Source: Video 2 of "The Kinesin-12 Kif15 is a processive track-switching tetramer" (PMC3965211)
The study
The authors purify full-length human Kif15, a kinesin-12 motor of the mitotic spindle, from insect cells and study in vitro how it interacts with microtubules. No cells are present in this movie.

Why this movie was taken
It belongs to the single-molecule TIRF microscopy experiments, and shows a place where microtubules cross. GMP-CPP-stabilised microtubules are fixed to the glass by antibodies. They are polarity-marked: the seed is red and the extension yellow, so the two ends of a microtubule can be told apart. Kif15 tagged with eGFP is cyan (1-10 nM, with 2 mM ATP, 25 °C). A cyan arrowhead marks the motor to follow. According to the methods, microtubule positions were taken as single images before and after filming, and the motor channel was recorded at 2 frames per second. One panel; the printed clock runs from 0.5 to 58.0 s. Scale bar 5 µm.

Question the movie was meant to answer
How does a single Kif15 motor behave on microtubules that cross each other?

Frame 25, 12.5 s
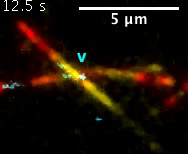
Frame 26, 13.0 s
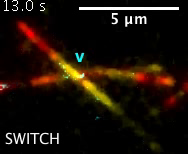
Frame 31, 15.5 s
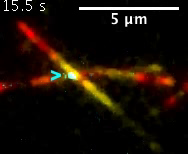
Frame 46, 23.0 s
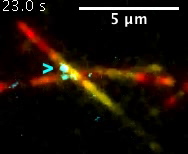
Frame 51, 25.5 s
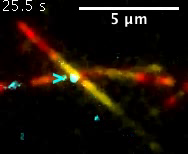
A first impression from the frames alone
The seed-directed excursion turns round where the bright stretch begins, so the motor may have walked on a hidden antiparallel overlapping microtubule. Seen: after the crossing the marked Kif15 runs about 0.9 µm toward the seed, dwells there for about 2-3 s (around 21-24 s), then returns along the same line. The turning point lies close to where the oblique track changes from dim orange to its brightest extension label. That stretch ends just past the crossing at a darker orange notch, beyond which the extension is less bright. Established: plus-end-directed kinesins do not normally step steadily toward the minus end, and extra label can mean overlapping filaments. Inference: the bright stretch may be a second, oppositely oriented microtubule lying on the first. Kif15 would then have switched twice, first onto the antiparallel partner, walking to its plus end and dwelling, then back onto the main microtubule. This explains the reversal without a bidirectional motor, and my notes did not consider it. It is also the geometry relevant to spindle bundles. A true switch in direction or a one-way weakly bound phase would be equally notable.

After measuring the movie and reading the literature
Motor turns back near a doubled label
In one event, a Kif15 motor that had switched tracks walked briefly the wrong way and turned round near a place where the microtubule label doubles; a hidden opposite-facing microtubule could explain this, but the match may be chance and the paper already reports the turn.

The decisive tests could not be run: the movie holds one tracked motor, one static and partly saturated tubulin picture, and no single-filament calibration. The one test of the proposal that could be run, whether the turn matches the label edge better than chance, did not support it.

Kif15 normally walks toward microtubule plus ends. In Video 2 a marked motor reaches a crossing, moves onto the oblique microtubule, heads toward its red seed (the minus end), turns, and walks back out. The first reader noticed that the turn lies where the yellow label becomes bright and proposed a hidden antiparallel microtubule.

The observation holds, as one event. The motor covers 0.9-1.1 µm toward the seed at 111-183 nm/s, stops about 2 s at 3.33 µm, and returns at up to 288 nm/s. Steps were 15 of 15 seed-directed, then 9 of 11 outward, unlike diffusion. The displayed label doubles from 96 to 192 around 3.2-3.4 µm and falls to 99 at the notch.

For the overlap: label doubling, a stop near the edge, and a motor known to switch filaments. Against it: channel offsets limit the match to about 0.1 µm, and a randomly placed turn would match a label feature that well 51% of the time. Label levels further out are not integers, and the motor passes an equally large fall at 6.4 µm without turning. No hidden seed is demonstrated. The stop is short beside the paper's 18.8 s median end dwell. Both legs share one lane, which leaves only stacked or very close filaments.

The authors' reading is a minus-end run followed by reversal, stated in the Video 2 legend. Their minus-end runs average 171 nm/s, 0.83 µm and 5.8 s, close to this one. But their text says such runs do not reverse, so this movie conflicts with it; a hidden overlap would remove the conflict. I put a true minus-end run with reversal at about 40% and the overlap at about 35%.

Identity at the crossing is also not airtight: a second spot sits on the horizontal filament in frame 29 beside the marked one. This touches the switch more than the reversal.

Neither of the two other movies opened shows a directed reversal at a label step. The nearest known result is the source paper itself. What is left as new is an untested alternative cause and a chance-level coincidence. Raw tubulin intensities, or reversals counted on verified single filaments, would decide.

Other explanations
1. Hidden antiparallel microtubule (first reader's idea), about 35%. For: displayed label doubles (96 to 192) close to the turn and returns to 99 at the notch near where the excursion began; no bidirectional motor is needed; the paper shows about 20% switching at intersections (n = 105) and, in Fig 3C, a dwell followed by a switch. Against: the positional match has a 51% chance level; the stop is about 2 s beside a median 18.8 s end dwell; label levels elsewhere are not integers (152, 77, 17) and the motor passes the fall at s 6.4 µm without turning; excess red at the notch is mostly predicted by the crossing filament (94 observed, 71 predicted), so no hidden seed is shown; there is no lateral shift between legs, which excludes a clearly separate lane but not stacked filaments. The second filament and its polarity are inferred.
2. Two motors, or a fresh one landing at the crossing, about 12%. In frame 29 a spot on the horizontal filament (x = 89, intensity 4,135) coexists with the marked one, and a spot near x = 90 appears at frame 27 just as the marked one dims. This questions the switch more than the excursion: apart from dim frame 36 the spot is continuous through the turn.
3. Diffusive or weakly bound excursion, about 8%. For: the paper finds diffusion as common as directed runs, exploring about 1 µm. Against: ordered steps, superlinear MSD, 0 of 60,000 walks.
4. Misregistration, drift or moved filament, about 5%. Cannot create the reversal, but weakens the label match: the motor leaves the imaged tail by 0.4-1.0 µm late on.

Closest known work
PMC3965211 (opened; source) is the nearest: same event, with the reversal in the legend, switching frequency, minus-end run statistics, and Fig 3C dwell-then-switch. Left as new: only the measured label doubling near the turn, which is at chance level, and the untested overlap explanation.
PMC5216134 (opened in part; KlpA kinesin-14): direction depends on being inside or outside an antiparallel overlap. Differs: other family, verified overlap, intrinsic change.
PMC4877575 (opened in part; Cin8 kinesin-5): tetramer that changes direction with ionic strength and between antiparallel microtubules. Differs: intrinsically bidirectional yeast motor.
PMC8345995 (not opened, abstract only): kinesin-5 on antiparallel microtubules, modelling.
Later Kif15 biophysics papers did not come up in the searches, so absence from print is not established.

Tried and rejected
Match of turn and label edge as proof: rejected, 51% by chance within 0.1 µm. Counting filaments by displayed label: rejected, red saturates and levels elsewhere are not integers. Hidden red seed at the notch: small excess over a broad model of the crossing filament (sd 6 px), not shown. Lane separation: none. A motor parked at the turn: a faint cyan column at s 3.35 (mean 26 late, against 9 at s 3.75), but bleed-through or compression could make it. Other motors on the stretch going both ways: none trackable.

